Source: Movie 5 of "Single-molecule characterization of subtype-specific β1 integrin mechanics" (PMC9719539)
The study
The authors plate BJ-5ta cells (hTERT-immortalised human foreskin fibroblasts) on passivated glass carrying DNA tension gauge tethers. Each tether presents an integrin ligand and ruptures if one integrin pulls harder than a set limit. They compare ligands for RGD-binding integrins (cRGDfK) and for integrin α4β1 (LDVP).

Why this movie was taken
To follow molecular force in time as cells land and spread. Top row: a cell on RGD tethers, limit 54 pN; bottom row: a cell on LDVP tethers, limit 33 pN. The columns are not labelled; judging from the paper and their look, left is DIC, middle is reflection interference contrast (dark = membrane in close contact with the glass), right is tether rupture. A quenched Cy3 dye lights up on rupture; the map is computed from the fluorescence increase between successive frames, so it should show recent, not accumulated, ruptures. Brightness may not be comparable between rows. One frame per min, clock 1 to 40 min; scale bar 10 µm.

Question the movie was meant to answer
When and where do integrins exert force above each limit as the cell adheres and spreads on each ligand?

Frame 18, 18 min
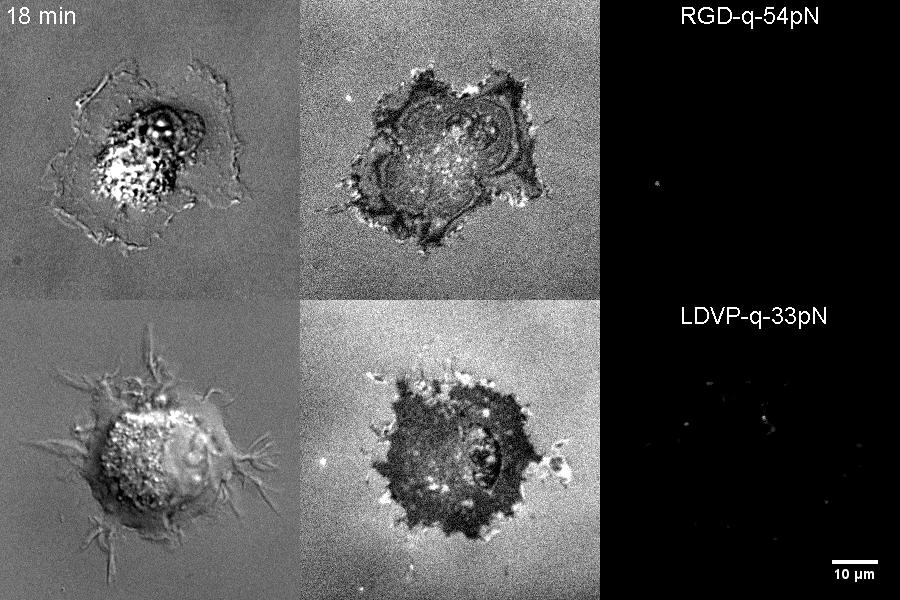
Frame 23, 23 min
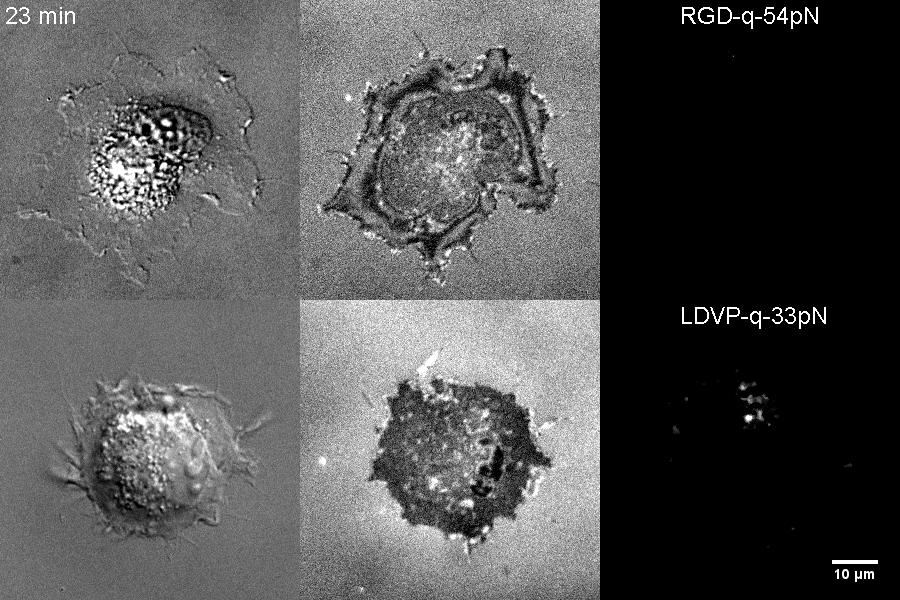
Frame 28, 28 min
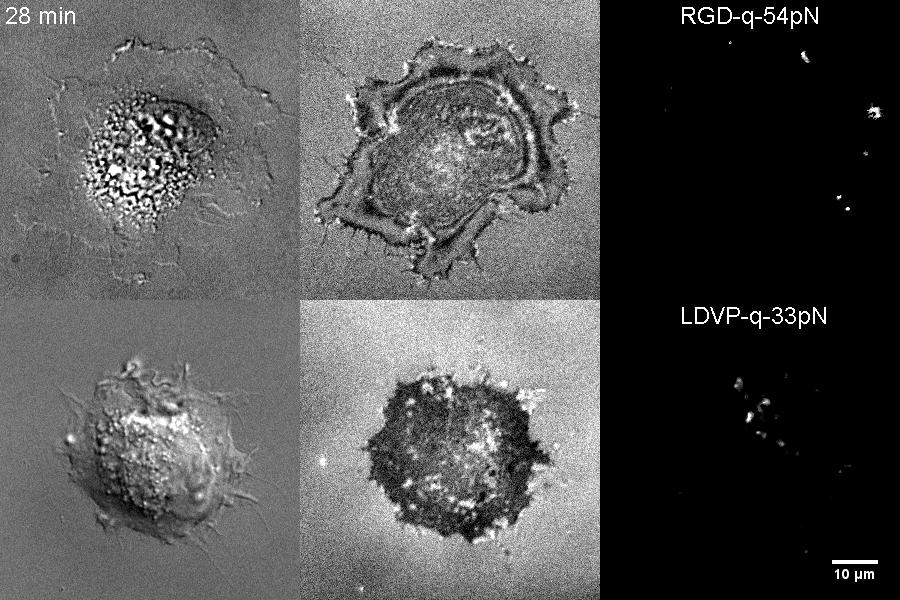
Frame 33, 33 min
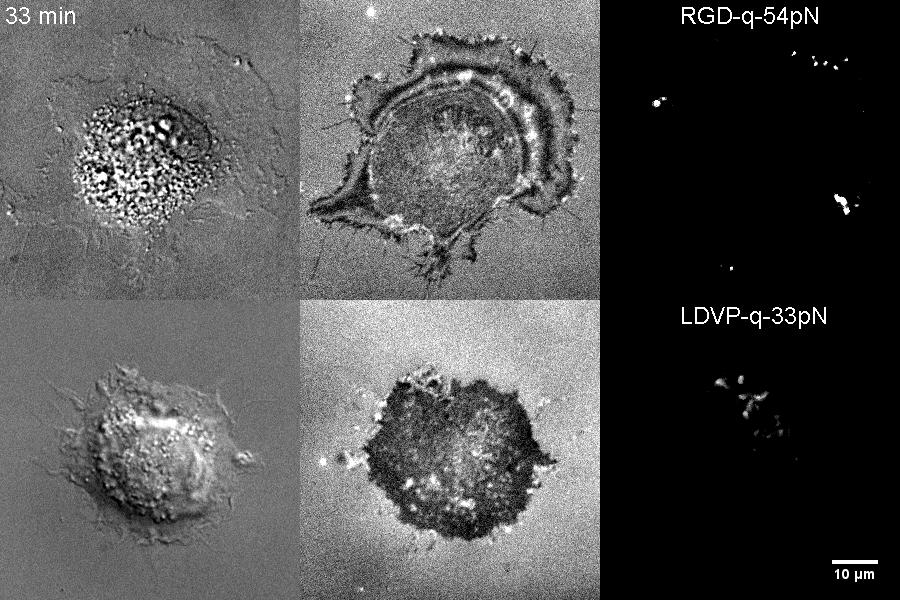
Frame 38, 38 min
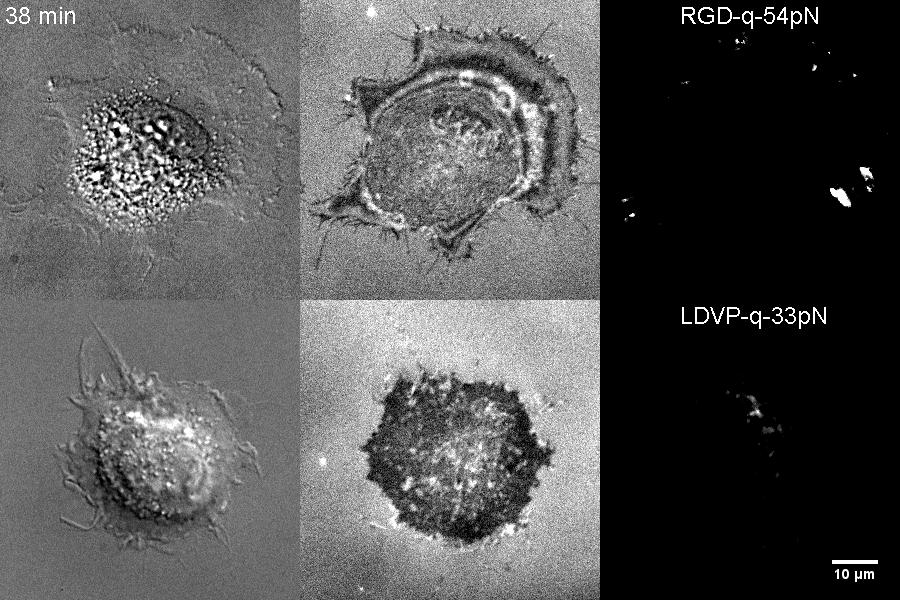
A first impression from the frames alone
The closed notch in the LDVP footprint may leave a lasting 'seam' where α4β1 keeps rupturing tethers. Frames: at 14-15 min ruptures flare at a notch in the upper contact edge, and at 17 min they form a broken line as the notch fills. Later trails (25-28, 31-34 and 37-38 min) lie along nearly the same oblique line on the glass, while most of the equally close contact elsewhere is silent. The notes report an inward shift but do not link the later trails to the site of the notch. Established: rupture is irreversible, so lasting activity needs intact tethers left there or access to new ones. Inference: two contact edges may have met and trapped a fold or poorly zipped strip that keeps lifting and re-engaging, so geometry would set where force appears. A lasting actomyosin structure along this line is the main alternative.

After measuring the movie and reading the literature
Lasting force patch, but not a seam
In one fibroblast spreading on an α4β1 ligand, tether-breaking force stayed mostly in one off-centre patch for 24 minutes near a former notch in the cell's footprint, but a second notch in the same cell went silent once it closed, so closing a notch is not enough to explain the patch.

What could not be tested comes first. This is one cell; its cytoskeleton, α4 and raw Cy3 signal were not recorded, and none of the 4 other movies has a rupture channel. No cause can be shown.

A fibroblast on the α4β1 ligand spreads to a near-round footprint, yet late tether rupture comes mostly from one place. The first reader proposed that a notch in the upper contact edge closed and left a seam that keeps lifting and pulling.

The lasting patch is real. The glass does not drift. One sixth of the angles holds about 85% of rupture from 17 minutes on, and the patch holds at least half of the signal in 24 of 24 frames. The axis of frame 17 predicts later rupture far better than random lines, and rupture is densest just inside the old upper edge. The patch is not one fixed line, however: its axis varies, it loops at 32-33 minutes, and the axis of the 14-17 minute flare predicts later trails poorly.

The seam idea is not supported. Only 27-33% of late rupture lies where the notch filled; 25-48% lies under older contact in the same sector. The cell also contains one comparison: a lower-left notch closed by about 13 minutes, having ruptured tethers strongly while filling, and was then essentially silent at every setting tried. Exhausted tethers do not fully explain this, since a third of its pixels had never visibly ruptured and none did later. Slightly brighter RICM at and just after rupture leaves some room for a lifted membrane.

A persistently active sector fits better, at about even odds. The patch was over-represented at 4-6 and 10-13 minutes, but not at 2-3 or 7-9 minutes, so its history is intermittent. The 90-120° edge shows the most DIC change of 12 sectors in every block from 13 to 40 minutes. DIC change tracks rupture between 8 and 32 minutes but not before or after. The inner limb lies under settled contact and may need a ventral structure; the paper shows central α4 and actin clusters on a related surface.

The paper plots this cell in Fig. 5b and apparently in Fig. 5g, and shows off-centre patches in other LDVP cells. The text read reports rupture inside and near the edge, not a lasting patch. What remains new is the two-notch comparison, one against one. Several cells imaged with actin and raw Cy3 would decide it.

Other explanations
(a) Trapped fold or seam, 0.08. FOR: rupture hugs the inside of the old edge and frame 17 prefigures the later axis; RICM at rupture pixels is slightly brighter than neighbours (+4.9±2.1 SE at lag 0, +6.1±2.2 one frame later, n = 20 frames); RICM fluctuation is higher there (16.9 against 12.1 in the same sector), though partly near the edge. AGAINST: 1 of 1 comparison notch (lower left) closed by about 13 min and went silent: 1338-1918 filled pixels, density 130-182 at 4-12 min, 0.00-0.06 at 17-40 min over all settings. Depletion is not a full excuse: 34% of its 1470 pixels showed no rupture by 16 min and 0% of those ruptured later. It remains possible that those pixels had few tethers, or that this notch zipped better. No brightening precedes rupture (lag -2, -0.4±2.7).
(b) Lasting ventral actin or α4 structure, 0.25 (raised). FOR: the inner limb is under old contact; Fig. 7b shows central α4 and actin clusters on LDVP-54pN. AGAINST: axis varies; no ventral stress fibres reported on LDVP-54pN; Y-27632 and ML-7 did not significantly reduce LDVP-33 rupture, blebbistatin partly did (p<0.01). Untested in this cell.
(c) Frustrated endocytosis, 0.05, untested; shown for αvβ5.
(d) Artefact (moving debris, uneven tethers, display), 0.12. The bead excludes drift; raw frames are not available to exclude moving debris.

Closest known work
Nearest: PMC9719539 (source, opened): this cell's patch is plotted and interior α4β1 rupture reported. Left as new: only the comparison of two closing notches in one cell and the measured persistence. PMC5109487 (opened by keyword): integrins outside focal adhesions transmit tension, mainly 43-54 pN; no single persistent patch in the passages read. PMC6148028 (opened by keyword): long-lived αvβ5 clathrin plaques independent of contractility; different integrin, no tether maps in the passages read. PMC6800454 (not opened, abstract only): pN integrin forces in podosomes. Seven searches found no seam or notch-closure result in titles and abstracts.

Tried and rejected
Line fitted to the late data and scored on the same data: circular, replaced by early-fitted axes. First counts included label pixels (maximum 24), masked in a check. The statement that half of 4-6 min rupture lay in the patch had no chance level; a check supplies it and shows the excess is absent at 2-3 and 7-9 min. A count that 69% of patch pixels silent before 17 min ruptured later is circular and not used. Footprints are unreliable in frames 1-2 and at the ragged edge; shares are given over nine settings.

